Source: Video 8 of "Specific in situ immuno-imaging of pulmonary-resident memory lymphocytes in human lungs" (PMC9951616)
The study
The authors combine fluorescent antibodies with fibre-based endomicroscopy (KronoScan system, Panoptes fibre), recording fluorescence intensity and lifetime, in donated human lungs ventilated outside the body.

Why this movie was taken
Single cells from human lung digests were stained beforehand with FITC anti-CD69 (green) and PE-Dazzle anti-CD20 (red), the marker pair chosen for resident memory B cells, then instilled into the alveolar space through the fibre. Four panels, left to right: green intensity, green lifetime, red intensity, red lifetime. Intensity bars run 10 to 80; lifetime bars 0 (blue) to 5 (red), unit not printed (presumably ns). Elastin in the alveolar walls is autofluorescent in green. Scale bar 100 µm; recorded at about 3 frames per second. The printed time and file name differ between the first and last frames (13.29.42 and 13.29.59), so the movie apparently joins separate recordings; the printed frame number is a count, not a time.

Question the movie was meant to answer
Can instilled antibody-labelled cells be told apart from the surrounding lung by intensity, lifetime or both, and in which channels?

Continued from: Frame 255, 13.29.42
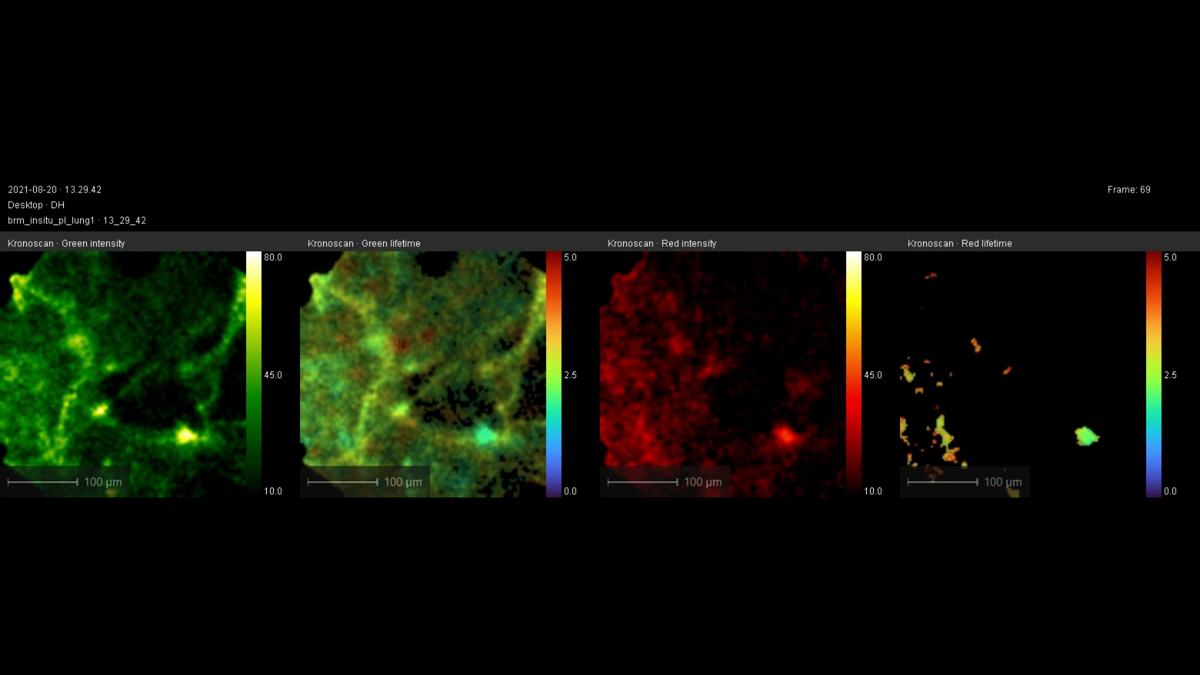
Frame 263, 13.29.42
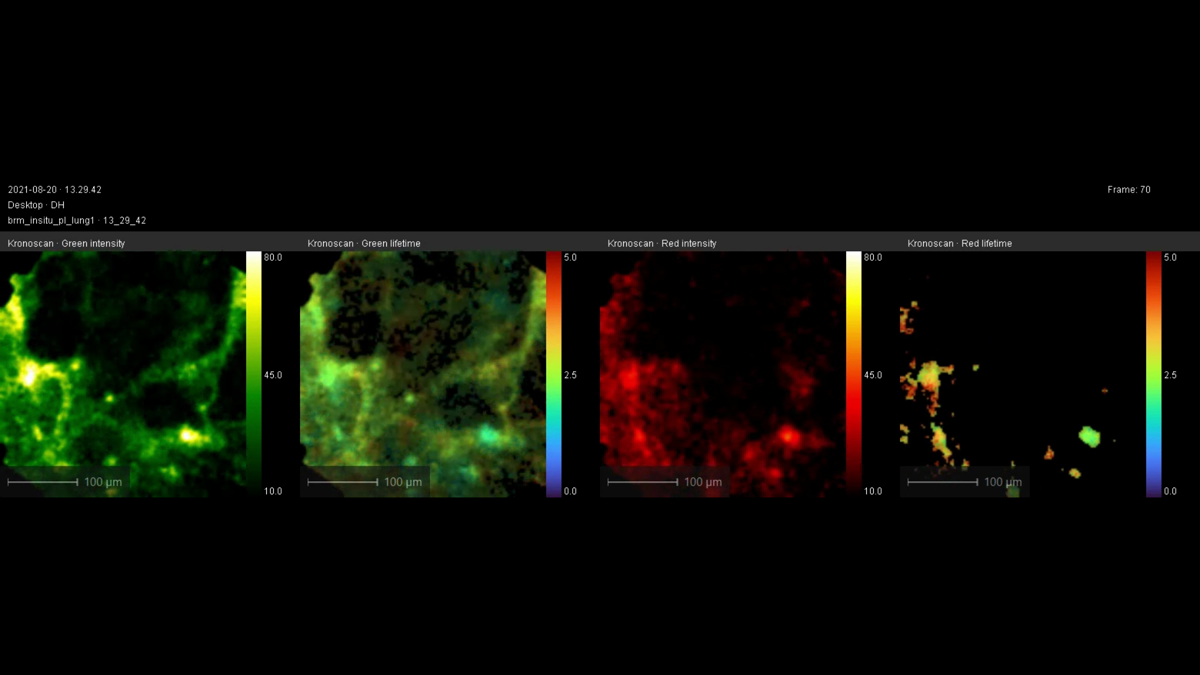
The alveolar wall opposite the candidate has deformed within one acquired frame, while the candidate has moved only about 6 µm, so the lung is stretching or refocusing unevenly rather than shifting as a block. The candidate probably stays attached to the septum beside it. Haze has cleared from the upper airspace, and the diffuse signal that remains stops sharply at the elastin septum bounding that airspace. It probably comes from wall tissue or fluid beyond the septum.

The change provides a useful control: a junction-like site on the opposite wall now reaches the top of the FITC scale, as the candidate does, so brightness alone no longer separates them. Its green lifetime, about 2.3, is only modestly longer than the candidate's 2. Its PE-Dazzle-channel signal is also strong, but its lifetime, mostly 3 to 3.5, resembles other wall tissue, against about 2.3 in the candidate. PE-Dazzle lifetime is therefore the clearest discriminator here, though it does not prove CD20.

The small spot nearby, about 10 µm across, is lymphocyte-sized but has a green lifetime nearer 2.4 and no clear PE-Dazzle match, so it remains unassigned.

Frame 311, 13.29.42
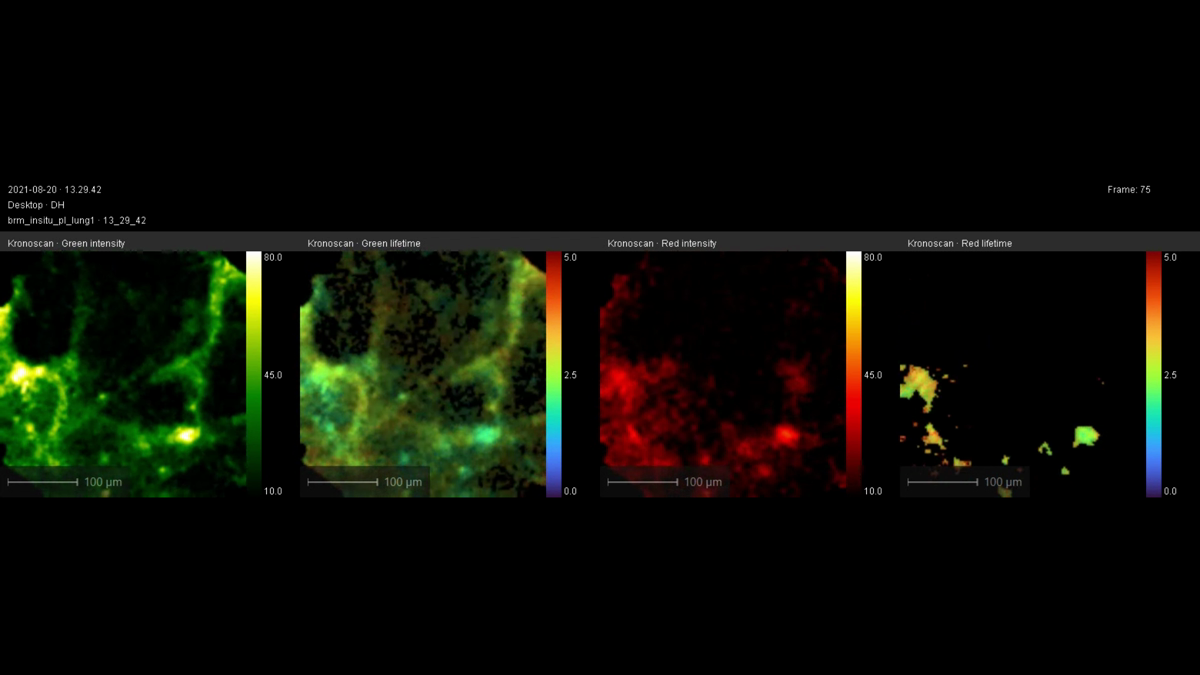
The alveolar walls keep deforming around the candidate cell or clump, which has stayed almost in place for about five acquired frames (under two seconds). The septum near it changed only a little at first, then straightened and shifted 20 to 30 µm within one frame. The opposite wall slid more gradually toward the field edge, and its upper PE-Dazzle signal faded. Uneven, passive wall movement fits both. The candidate's steadiness suggests adhesion, but it could also be lodged against the wall.

Its lifetimes hold near 2 for FITC and 2.2 to 2.5 for PE-Dazzle, so the readout survives tissue motion. Across the field, a loop of elastin now encloses a dimmer area whose green lifetime also falls toward 2. Without a compact, bright body there, free dye or out-of-focus cells are plausible, and short green lifetime alone is not specific. The adjacent wall's PE-Dazzle lifetime, now roughly 2.7 to 3.3, also comes closer to the candidate's, narrowing the separation I described. The combined signature still distinguishes it.

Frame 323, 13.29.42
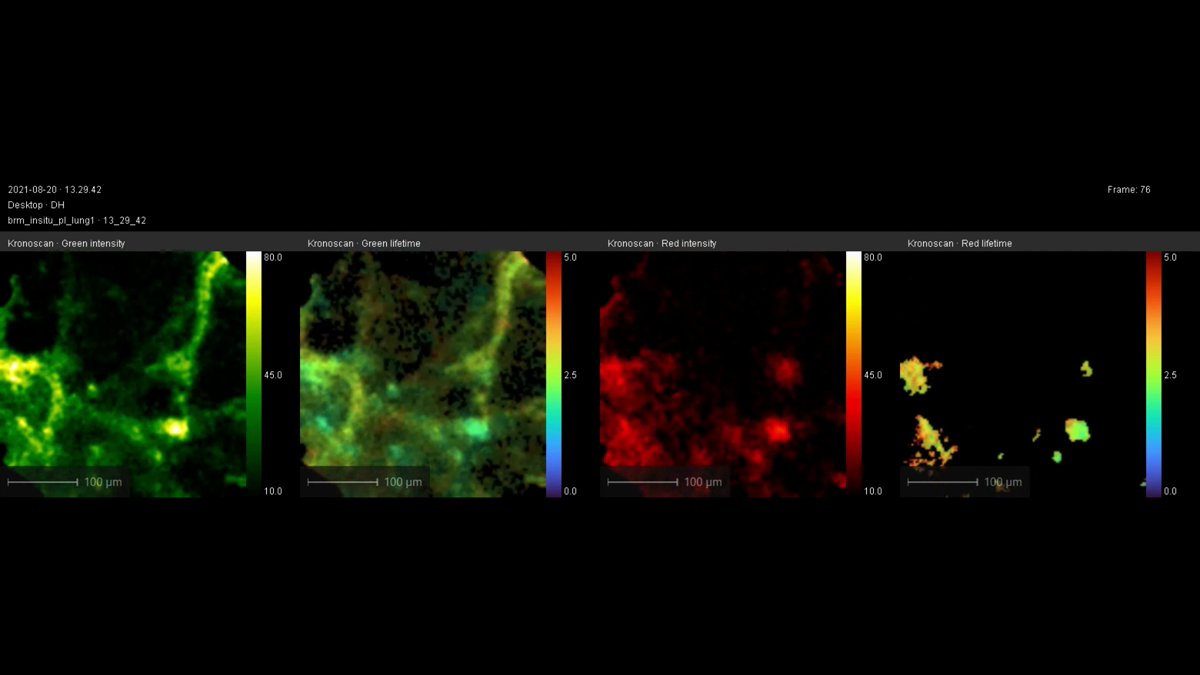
The candidate cell or clump is moving with its septum, which strengthens the case for attachment. Within one acquired frame it shifts about 15 µm while the strand above it moves about 20 µm in roughly the same direction, so the tissue now moves more nearly as a block than in the earlier uneven deformation. Its FITC lifetime stays near 2 and its PE-Dazzle lifetime near 2.4 to 2.5.

Where that septum branches, a body about 30 µm across has sharpened, with a ring-like FITC outline and a rounder PE-Dazzle patch that now yields a lifetime. Its FITC lifetime, about 2.4, lies between the candidate's 2 and the strand's 2.7, and its PE-Dazzle lifetime is nearer 2.9, so it is probably wall tissue at a junction, though an autofluorescent macrophage could look similar. It cannot be called a second B cell.

A small spot below the candidate, about 15 µm across, is more interesting: it now has lifetimes close to the candidate's in both channels (about 2.2 and 2.3), having been only a speck in the previous frame. Stained single cells look about 12 to 20 µm across through this fibre in the study's dish recording, so it could be a single labelled cell, but its signal is weak.

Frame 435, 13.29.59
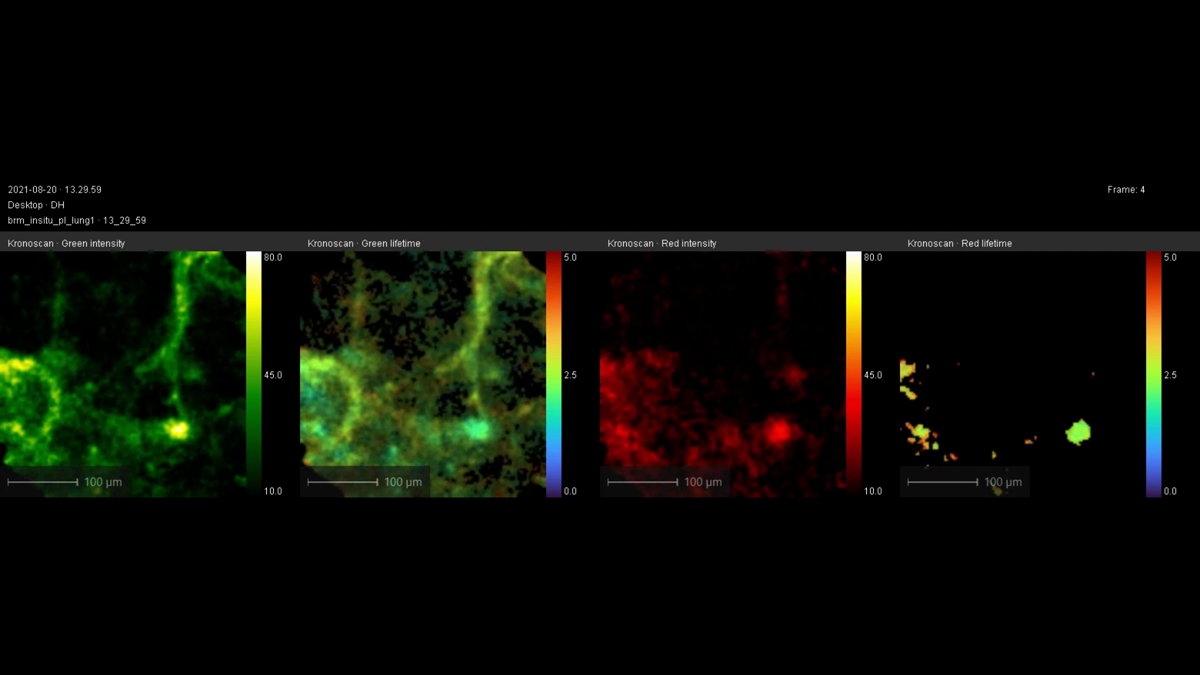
The alveolar wall swings gradually around the candidate cell or clump, rather than moving with it as a block. The septum's upper part shifts a few tens of micrometres sideways over several acquired frames, while the candidate stays within about 5 µm at the wall's lower end, fitting passive deformation around an attached or lodged object. Similar anatomy across the change of recording implies a short gap or tissue returning to much the same position; dwell time is uncertain.

The candidate's FITC lifetime remains near 2. Its PE-Dazzle lifetime lengthens from 2.3 to about 2.7 by the end of the first recording and reads 2.4 again at the start of the second, without a matching change in intensity, so differences of a few tenths are probably measurement scatter. Meanwhile, the rounded body at the branch dims, ends up beside the strand and loses most of its PE-Dazzle lifetime, so it may lie at another depth; my wall-junction reading is less secure. The small spot below held a PE-Dazzle lifetime of 2.1 to 2.4 for four frames, then read about 3.6 and faded, while its FITC lifetime stayed near 2. That weakens the single-cell idea without excluding it.

Near the elastin loop, a patch reads about 3 in PE-Dazzle lifetime, with a shorter core near 2.8, where FITC lifetime is near 2.1. Label mixed with wall signal is plausible there, but no cell outline is resolved.

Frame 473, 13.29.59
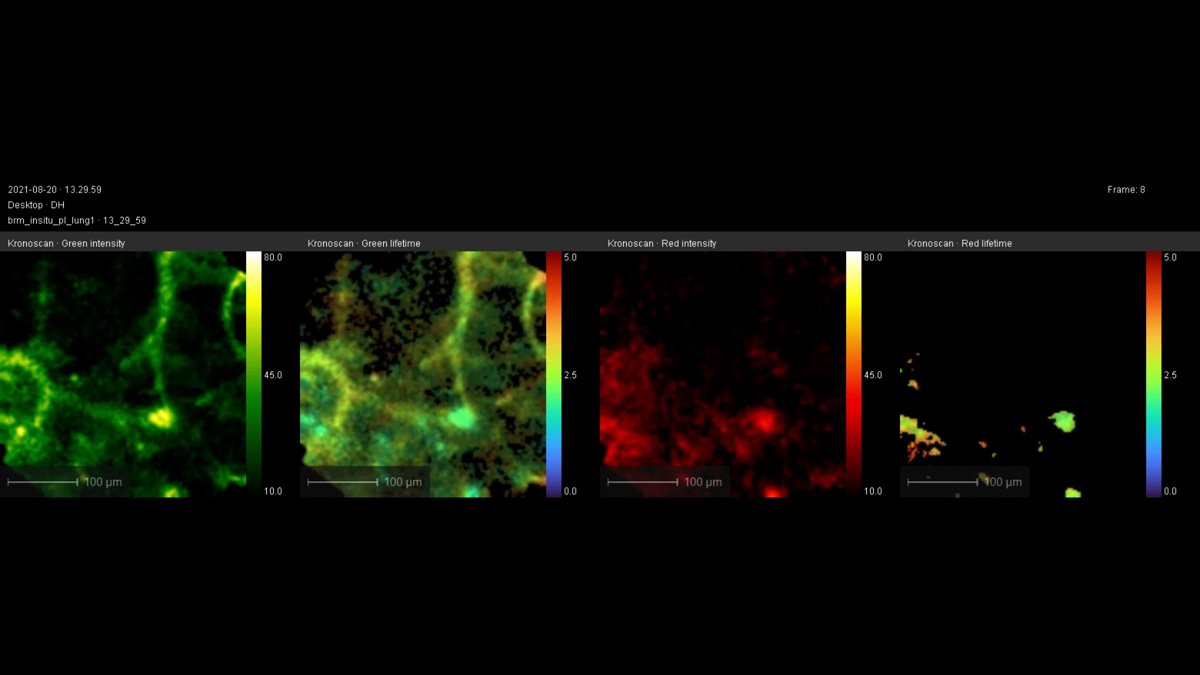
The candidate cell or clump is carried along with its septum. It holds position at first, then moves about 25 µm over the last two acquired frames. The elastin strand shifts 20 to 25 µm and the loop across the field about 15 µm the same way, so this is mainly passive tissue movement past the fibre. Remaining at the strand's foot again favours attachment. Its FITC lifetime near 2.1 and PE-Dazzle lifetime of 2.3 to 2.7 survive the ride.

The same shift brings a second candidate into the lower edge, with a short FITC lifetime near 2 and a PE-Dazzle lifetime near 2.7, both persisting into a second frame. It could be more labelled cells, but its outline is cut off. By contrast, a curved elastin band entering opposite, perhaps an alveolar entrance ring, is bright in FITC, with a lifetime near 2.6 and no clear PE-Dazzle match. PE-Dazzle lifetime near the first loop remains mixed, about 2.8 to 3.9 with a shorter core, so label there is still unproven.

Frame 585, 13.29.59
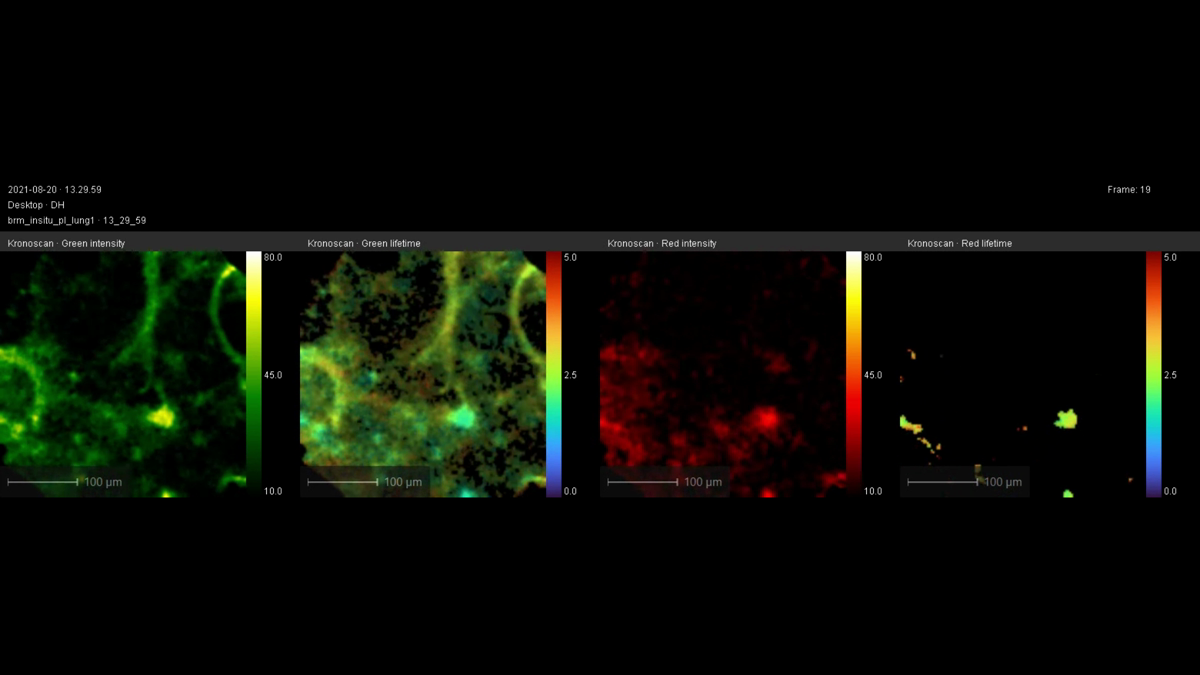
The candidate cell or clump stays within about 5 µm for some 11 acquired frames, nearly four seconds, while the alveolar walls drift slowly past it. The upper elastin strand and the curved band shift about 20 µm the same way, and the loop only about 6 µm, so the lung is still deforming passively and unevenly. The candidate's septum is probably pinned there, or the fibre tip is pressing on it. The thin strand joining it to the branch fades and looks broken late on, most likely by tilting out of focus, so attachment is not directly shown.

The candidate's FITC lifetime holds at 2.0 to 2.1, but its PE-Dazzle lifetime lengthens gradually from about 2.3 to 2.7, which narrows its contrast with the patch beside the loop, at about 3. That patch shrinks to about a third of its area while the candidate keeps most of its PE-Dazzle intensity, so refocusing explains it better than general bleaching. The lower-edge candidate slips out of the field for about four frames and then returns with short lifetimes in both channels, still cut off, so the same body probably moved in and out with the tissue.

The small spot below the main candidate keeps a FITC lifetime near 2.1 but reads only intermittently in PE-Dazzle, about 3, and a spot outside the loop changes from elastin-like to about 2.2 to 2.4 in FITC lifetime without PE-Dazzle support. Neither can be called a cell.

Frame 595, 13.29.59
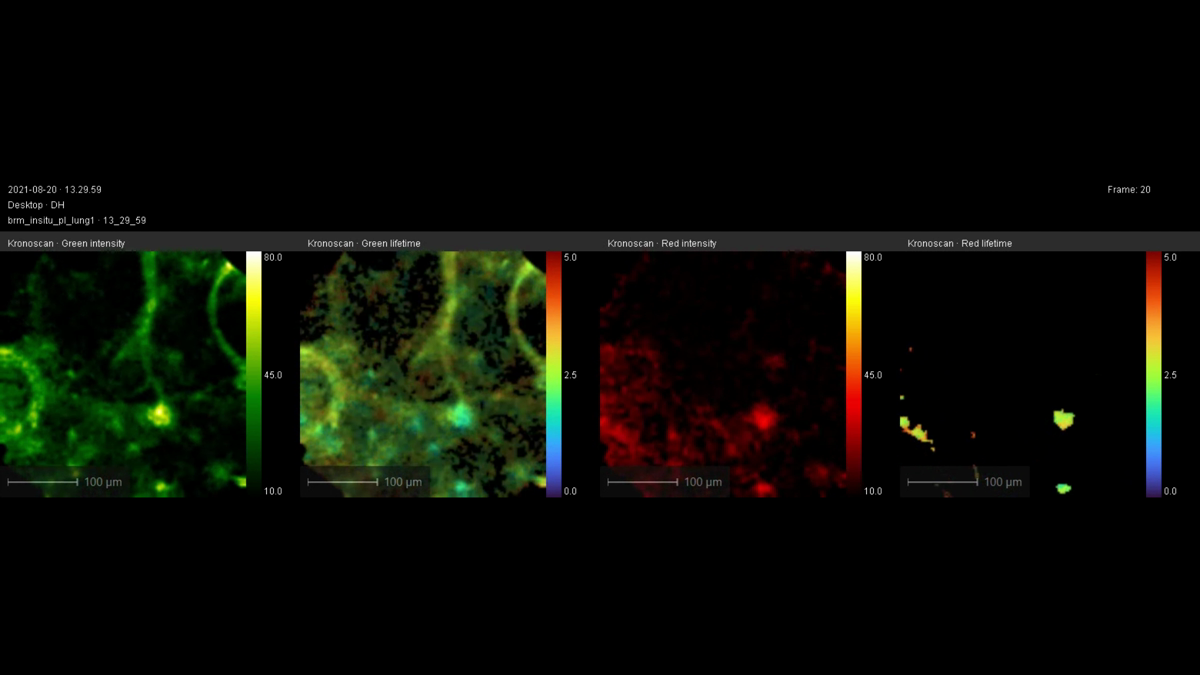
The second candidate has been carried inward from the lower edge by about 10 µm, within one acquired frame, and now looks compact and almost complete. Its PE-Dazzle lifetime patch is about 20 by 12 µm and reads near 2.3, with a FITC lifetime near 1.9. The main candidate shares the short FITC lifetime but currently reads about 2.7 in PE-Dazzle, so the second body is the closer match to stained cells in the study's dish recording, which read about 2.1. Its size suits one blurred lymphocyte or a few, although a small autofluorescent macrophage is not excluded. The main candidate moved only about 4 µm and the elastin loop about 3 µm, so the lung is still deforming unevenly.

The thin septum has refocused into a continuous strand reaching the main candidate, so its earlier broken appearance was a focus effect, and attachment again looks likely. Beside the loop, the PE-Dazzle lifetime patch has grown slightly, about 3 overall with a core near 2.8. This weakens the idea that label there was lost, but wall autofluorescence still fits. The small spot outside the loop has faded, so it remains unassigned.

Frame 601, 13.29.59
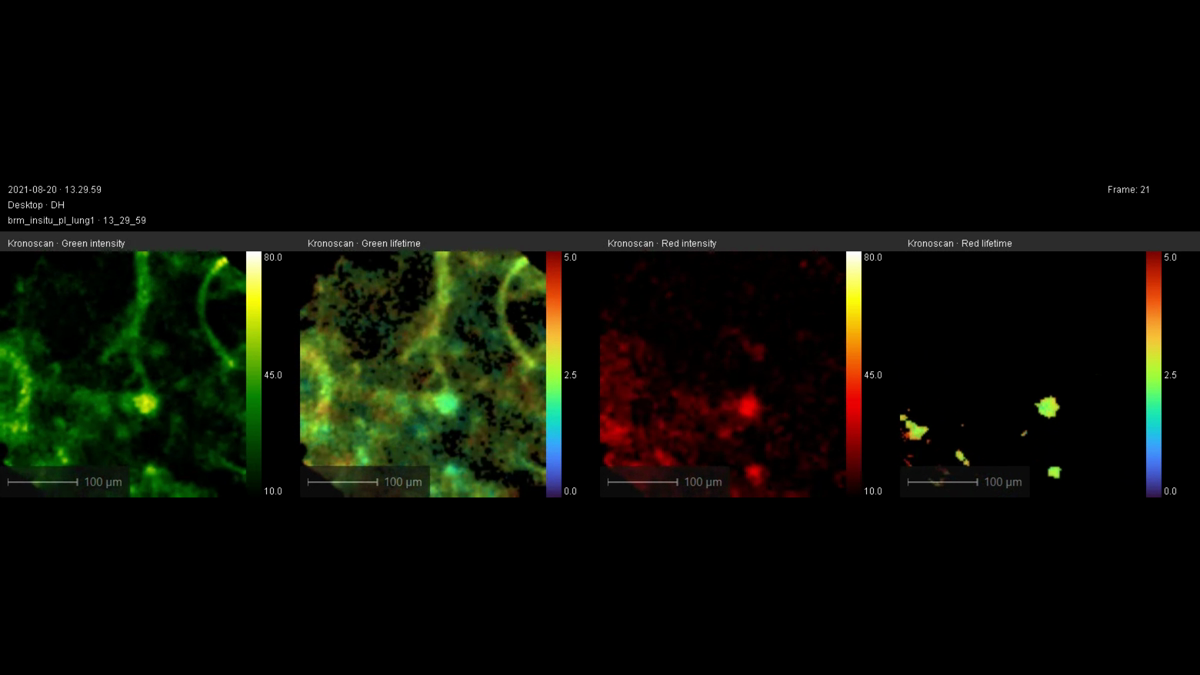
The lung has shifted past the fibre nearly as a block within one acquired frame, carrying both candidates with the tissue. The main and second candidates each move about 27 µm in similar directions and keep roughly their spacing. The septum and loop move the same way, though less, about 10 to 16 µm sideways so far, and the thin strand still ends on the main candidate, so attachment to the wall is better supported.

The second candidate is now fully in view, roughly 15 to 20 µm across, with PE-Dazzle intensity and a lifetime near 2.4. That is the apparent size of stained single cells through this fibre in the study's dish recording, so it could be one cell. A third, elongated patch, only faintly visible near the lower edge before, now reads about 2.9 with a longer-lifetime rim and a FITC lifetime near 2.3; it is a weaker candidate.

A spot of about 15 µm between these bodies travels along with a FITC lifetime near 2.1 but almost no PE-Dazzle lifetime. It could be a CD69⁺ T cell, or autofluorescence. The main candidate's FITC lifetime is about 2.1, still well below elastin at about 2.6.

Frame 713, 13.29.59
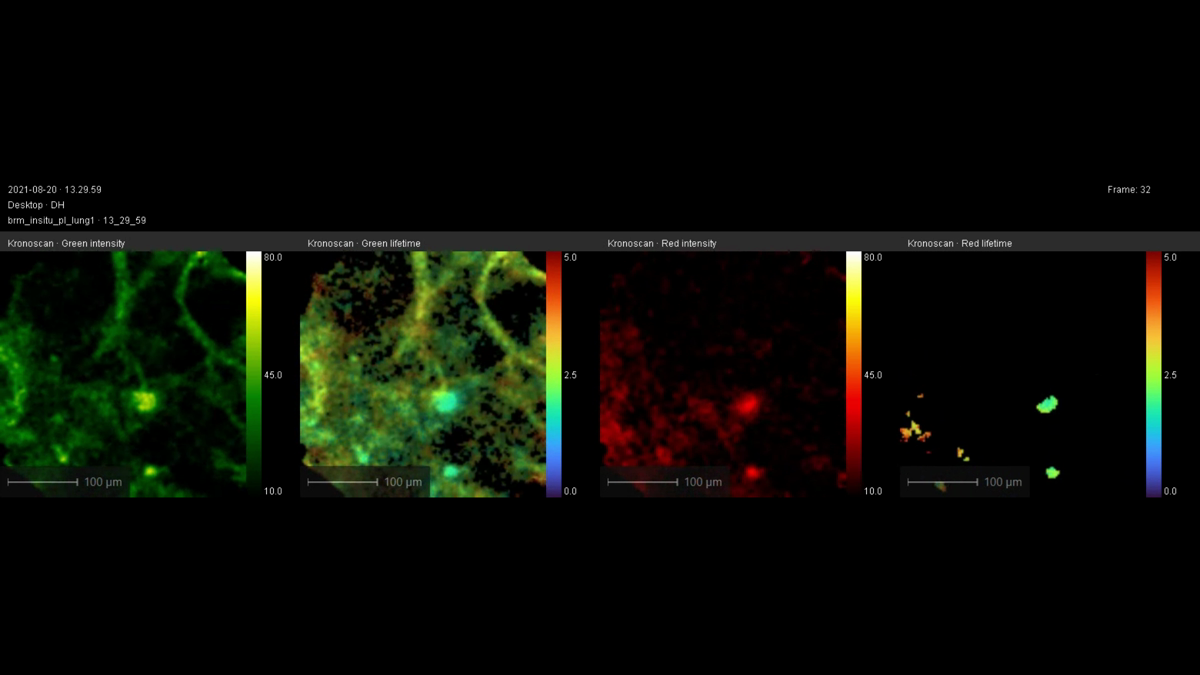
The alveolar walls settle and then drift slowly around the two candidate labelled cells or clumps. In the first frame the upper strand catches up with the previous jump, by about 14 µm, so that shift was close to a block movement. Over the remaining ten frames (over three seconds) the upper strand and the curved band creep about 10 to 20 µm the same way, the strand's forked foot about 7 µm, and both candidates stay within about 5 µm. This graded, one-way drift fits slow passive stretch or recoil, with the candidates' region perhaps held by the fibre tip. The thin septum still reaches the main candidate, so attachment remains plausible.

The main candidate's PE-Dazzle lifetime drops from about 2.6 to 2.2 within one frame and stays at 2.1 to 2.3, with FITC near 1.9 to 2, so these values match stained cells in the study's dish recording (about 2.1) better than before. The second candidate holds at 2.2 to 2.5. The small spot between them, seen before in FITC only, now also gives PE-Dazzle lifetimes, about 2.4 to 2.8 at its clearest, before fading; it is weak, but a double-labelled cell is possible. By contrast, the third patch reads about 2.8 to 3.7, as does the signal around the loop. Both look more like wall autofluorescence, and I would no longer count the third patch as a likely cell.

